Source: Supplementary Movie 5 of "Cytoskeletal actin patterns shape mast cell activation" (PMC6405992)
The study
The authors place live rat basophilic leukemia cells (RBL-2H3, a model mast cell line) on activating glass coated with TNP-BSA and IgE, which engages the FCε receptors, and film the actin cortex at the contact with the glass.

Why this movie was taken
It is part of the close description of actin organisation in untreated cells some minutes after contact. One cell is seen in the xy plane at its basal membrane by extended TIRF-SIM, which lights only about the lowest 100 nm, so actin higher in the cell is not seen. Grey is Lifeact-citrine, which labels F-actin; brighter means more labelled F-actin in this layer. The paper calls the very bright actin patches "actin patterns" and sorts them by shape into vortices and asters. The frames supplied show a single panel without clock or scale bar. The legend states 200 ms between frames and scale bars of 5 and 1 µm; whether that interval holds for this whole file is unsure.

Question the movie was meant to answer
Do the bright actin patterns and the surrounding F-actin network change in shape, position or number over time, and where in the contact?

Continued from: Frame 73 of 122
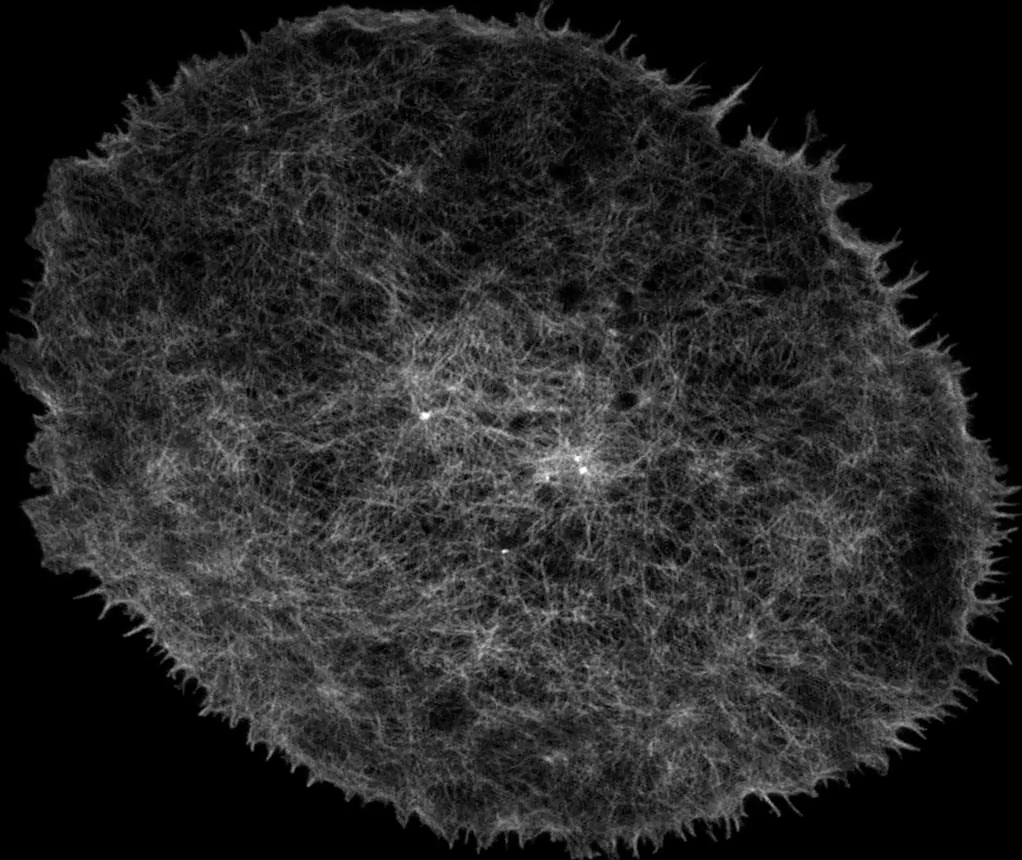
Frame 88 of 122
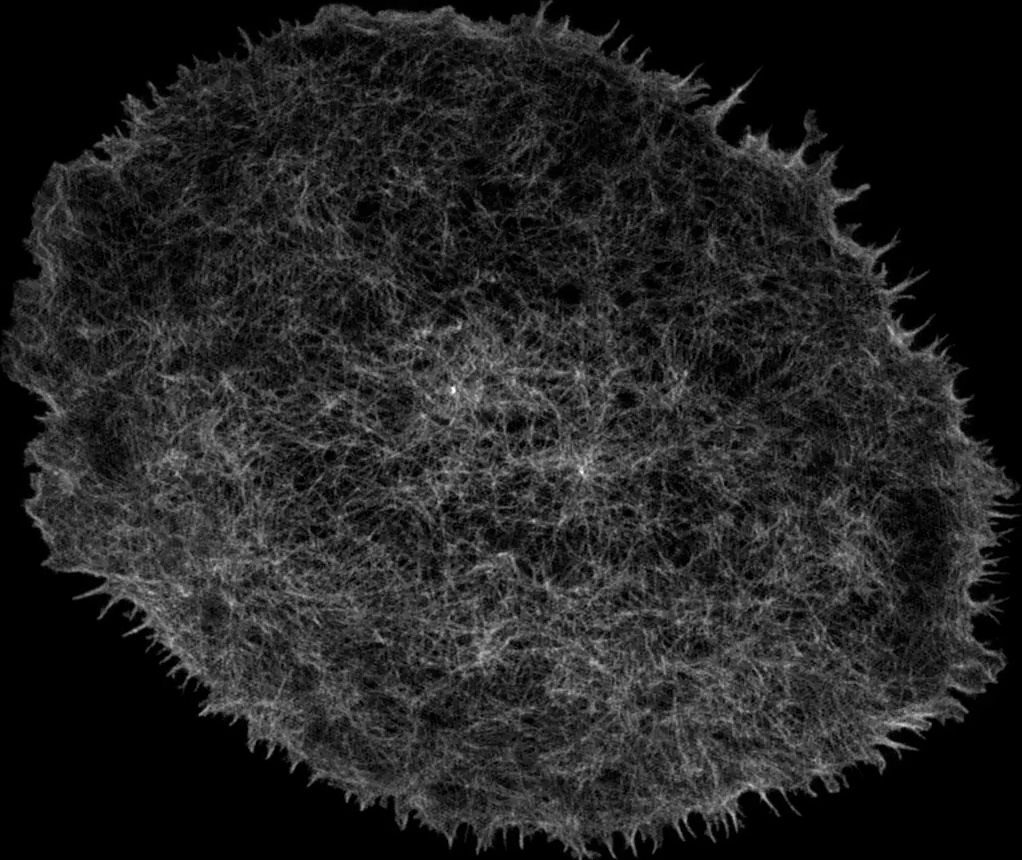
The contact cortex is settling into a nearly patch-free mesh, with assembly reduced to small, short-lived foci. The aster's remaining foci reduce to one by frame 78, which dims to a small core by 81 but stays put, keeping its radiating filaments through 88. Such a convergence point may be held by crosslinkers or a residual nucleator; neither is labelled.

The fixed inner-edge focus fades by frame 81 and glimmers again near 85. At 88 a new one brightens a short distance away while a faint trace remains at the old site, which favours fresh nucleation over sliding. Puncta flare beyond the aster near frame 78 and soon fade, as does a lone punctum in the lower half, bright at 73-80 and gone by 84. The coreless star in the lower half gains a bright streak by 75-78, then loses it but keeps its filaments, so a lingering aster can re-fire.

The upper part of the left margin advances as a thin lamella while an actin-poor area opens behind the margin, perhaps through local disassembly or membrane lift-off. Other stretches of the edge draw in, so the contact does not grow.

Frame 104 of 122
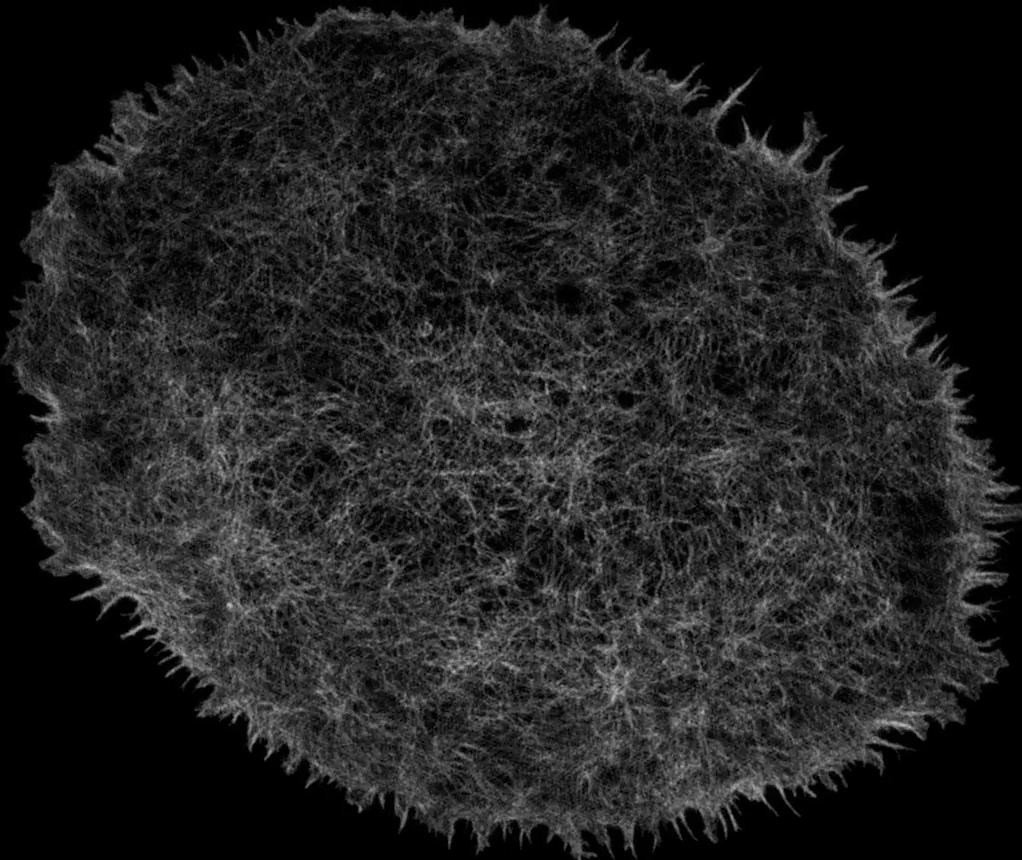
The contact cortex is losing its last bright cores in the former crossing band, and assembly continues only at small, scattered sites. The residual aster loses its core by frame 91, and its radial arms then blend into the surrounding mesh. Arms therefore outlast the core only for a while, as expected if filaments without renewed nucleation turn over or are reoriented by the network.

Nearby, the inner-edge focus fades as a gap opens beside it by frame 91. F-actin gathers around this gap, with puncta flaring on its rim at 93-96 and one lasting to about 100, then dims to leave a smaller round hole. Rim nucleation may be closing it, though membrane tethered around a docked or fused granule could look similar. A tiny ring in the upper band persists from about 91.

In the lower half, the old coreless star loosens to a faint tuft of filaments that keeps its place, while a new aster forms closer to the margin from frame 93 and persists to 104, favouring fresh assembly over sliding. Mesh also partly refills the actin-poor area behind the left margin.

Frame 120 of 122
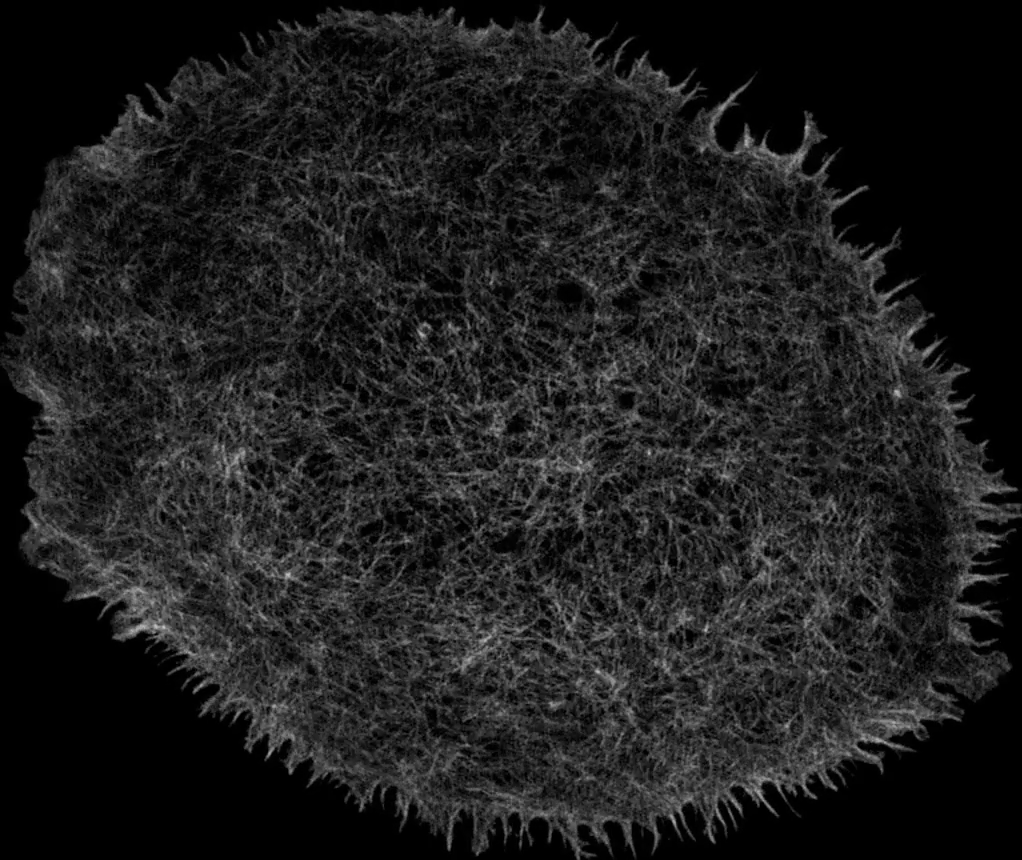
The contact cortex still nucleates actin locally, but its foci are few, small and mostly short-lived, and two of them re-fire at or beside old sites. A focus flares deeper in the lower half at frames 106-109, right beside the loosened star, then dies down to a short filament streak. Filaments also converge near the middle of the contact at 110-115, brightest around 112, exactly where the former dominant aster lost its last core, and dim again. Such reuse suggests that a membrane anchor or residual nucleator marks the place after the bright core has gone, though neither is labelled. The aster near the lower margin fades from 107 and has lost its core by about 112.

Two smaller structures last longer: the tiny ring keeps its place and gains neighbouring puncta by 115, and a compact spot just inside the right margin persists from about 112. Stable membrane anchorage might hold them. The central gap shrinks further as mesh closes around it, while other round gaps barely change.

The cell also extends small thin lamellae at the upper-left, lower-left and lower-right margins, balanced by retraction elsewhere, so the contact does not grow. Local protrusion as patches decline suggests assembly is regulated separately at the edge and in the patches, or that they share a limited pool of actin or Arp2/3; Lifeact cannot decide.

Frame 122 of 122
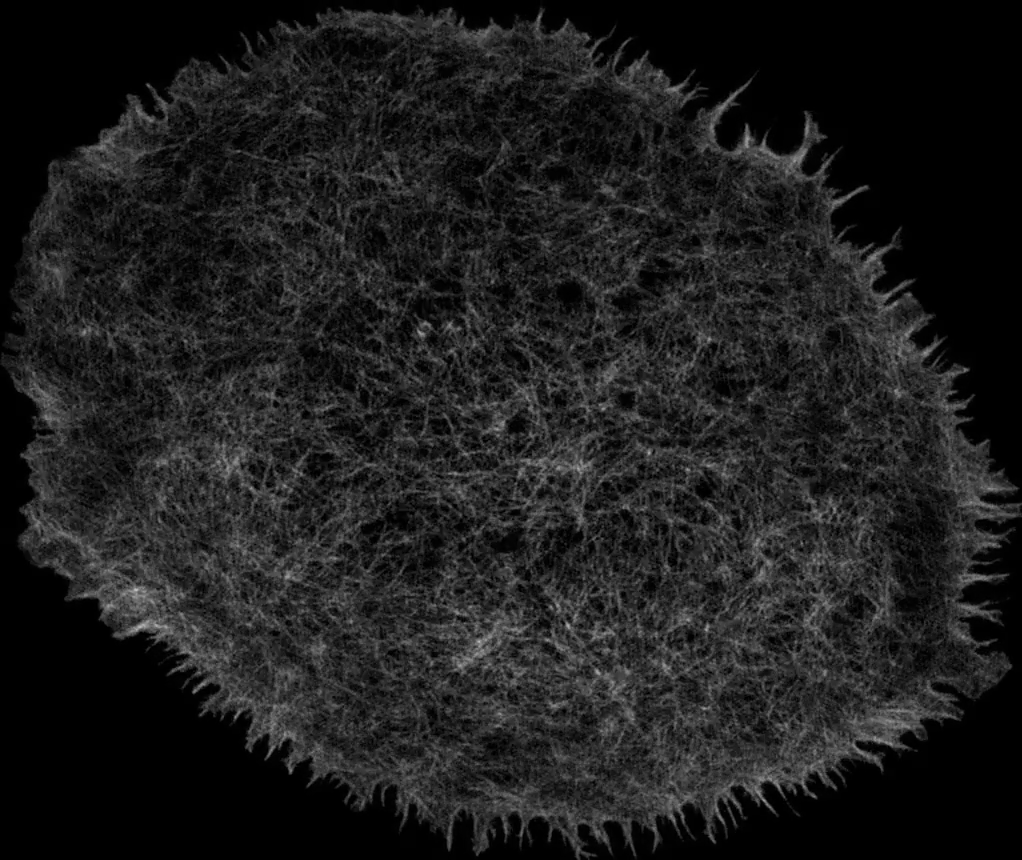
The contact cortex ends as a nearly patch-free mesh that still remodels, while larger structures hold their places. Individual filaments rearrange between frames, yet the tiny ring with its neighbouring puncta, the filament streak in the lower half and the main round gaps stay put. The compact spot inside the right margin has nearly faded by frame 121, so the stable anchorage suggested earlier now fits only the ring. A small punctum in the lower-left mesh also fades, and the brighter mesh above it loosens. At the lower-left margin, F-actin fills in between the spikes as the lamella smooths and brightens, probably through branched assembly at the edge.

Over the film, then, patches change shape, number and site mainly by local assembly and loss, as expected if nucleation is switched on and off in places while the mesh persists. Bleaching could contribute to the overall dimming, but not to individual patches vanishing beside mesh that stays bright.

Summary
This mast cell keeps a thin F-actin cortex against antigen-coated glass, where receptor signalling probably drives local nucleation of bright patches within a longer-lived mesh. At frame 1, dozens of patches occupy a peripheral arc and a crossing band around a filament-poor centre. Through frames 10-35, patches appear, fade, join and re-form, while actin-poor holes open and refill beside them along the arc. Between about frames 35 and 44 the left and lower arc loses nearly all its bright cores one after another, though mesh remains. Assembly then centres on the crossing band, where one aster dominates at frame 57, re-brightens at 65-68 and breaks down by 73. Meanwhile mesh fills the sparse centre. From frame 88 only small, mostly brief foci form, and by 122 the contact is a nearly patch-free mesh. Small lamellae come and go at the margin, but the contact area changes by only about 1%, so this is remodelling of the cortex and not further spreading. At 200 ms per frame this spans about 24 s, but the mesh changes per frame as much as in roughly one to two seconds of the study's clocked movies, so a few minutes is more likely.

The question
Yes: patches change in shape, position and number, and the network changes too. Number holds or rises slightly at first (frames 1-14), then falls to almost none (122). Shapes convert in both directions: one ring opens into a star (26-29), another fills to a solid core (33-37), and joined foci form a ring, then a solid aster (46-56). Patch distribution shifts mainly by loss and new assembly, along the peripheral arc (13-35), then in the crossing band (35-73); many individual patches barely move. Mesh invades the sparse centre (1, 23, 44). The movie answers clearly that these changes occur and where, but only partly how: it cannot separate nucleation, contraction and membrane lift-off. Rates are uncertain, and one cell cannot show how general this is.

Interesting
Aster arms outlast their cores (frames 17-29, 88-104), and the site outlasts both: the dominant aster loses its last core by 91, yet filaments converge again at the same spot at 110-115. Nucleation may stop before crosslinked filaments disperse, while a membrane anchor or residual nucleator marks the place. I am fairly confident of the order and the return, less of the cause. Two-colour movies from the same study place Arp2/3 on such patches and myosin II around them, and in HeLa cells vortices kept their form with myosin II inhibited (PMC5316839). Following Arp2/3 at one site through loss and return, while acutely inhibiting Arp2/3 (CK-666) or myosin II, would test it.

Several round gaps in the crossing band hold their places, one from frame 1 to 122, whereas arc holes mostly refill within several frames. The lasting gaps may be cortex kept open by docked granules or other organelles, or membrane held off the glass. Another movie of the study shows annexin V binding building up in actin-poor regions, which would fit secretion sites, but nothing here reports secretion. Their persistence is clear; their identity is a guess. A granule marker plus a membrane dye in TIRF would distinguish these.

Patches along the left and lower arc disappear in a staggered sequence by frames 43-44, while the band stays active and the centre gains mesh. Gradual regional loss of signalling, or competition for actin or Arp2/3, could explain this; I am moderately confident it is regional. A Cdc42 activity sensor and local optogenetic activation could test it.

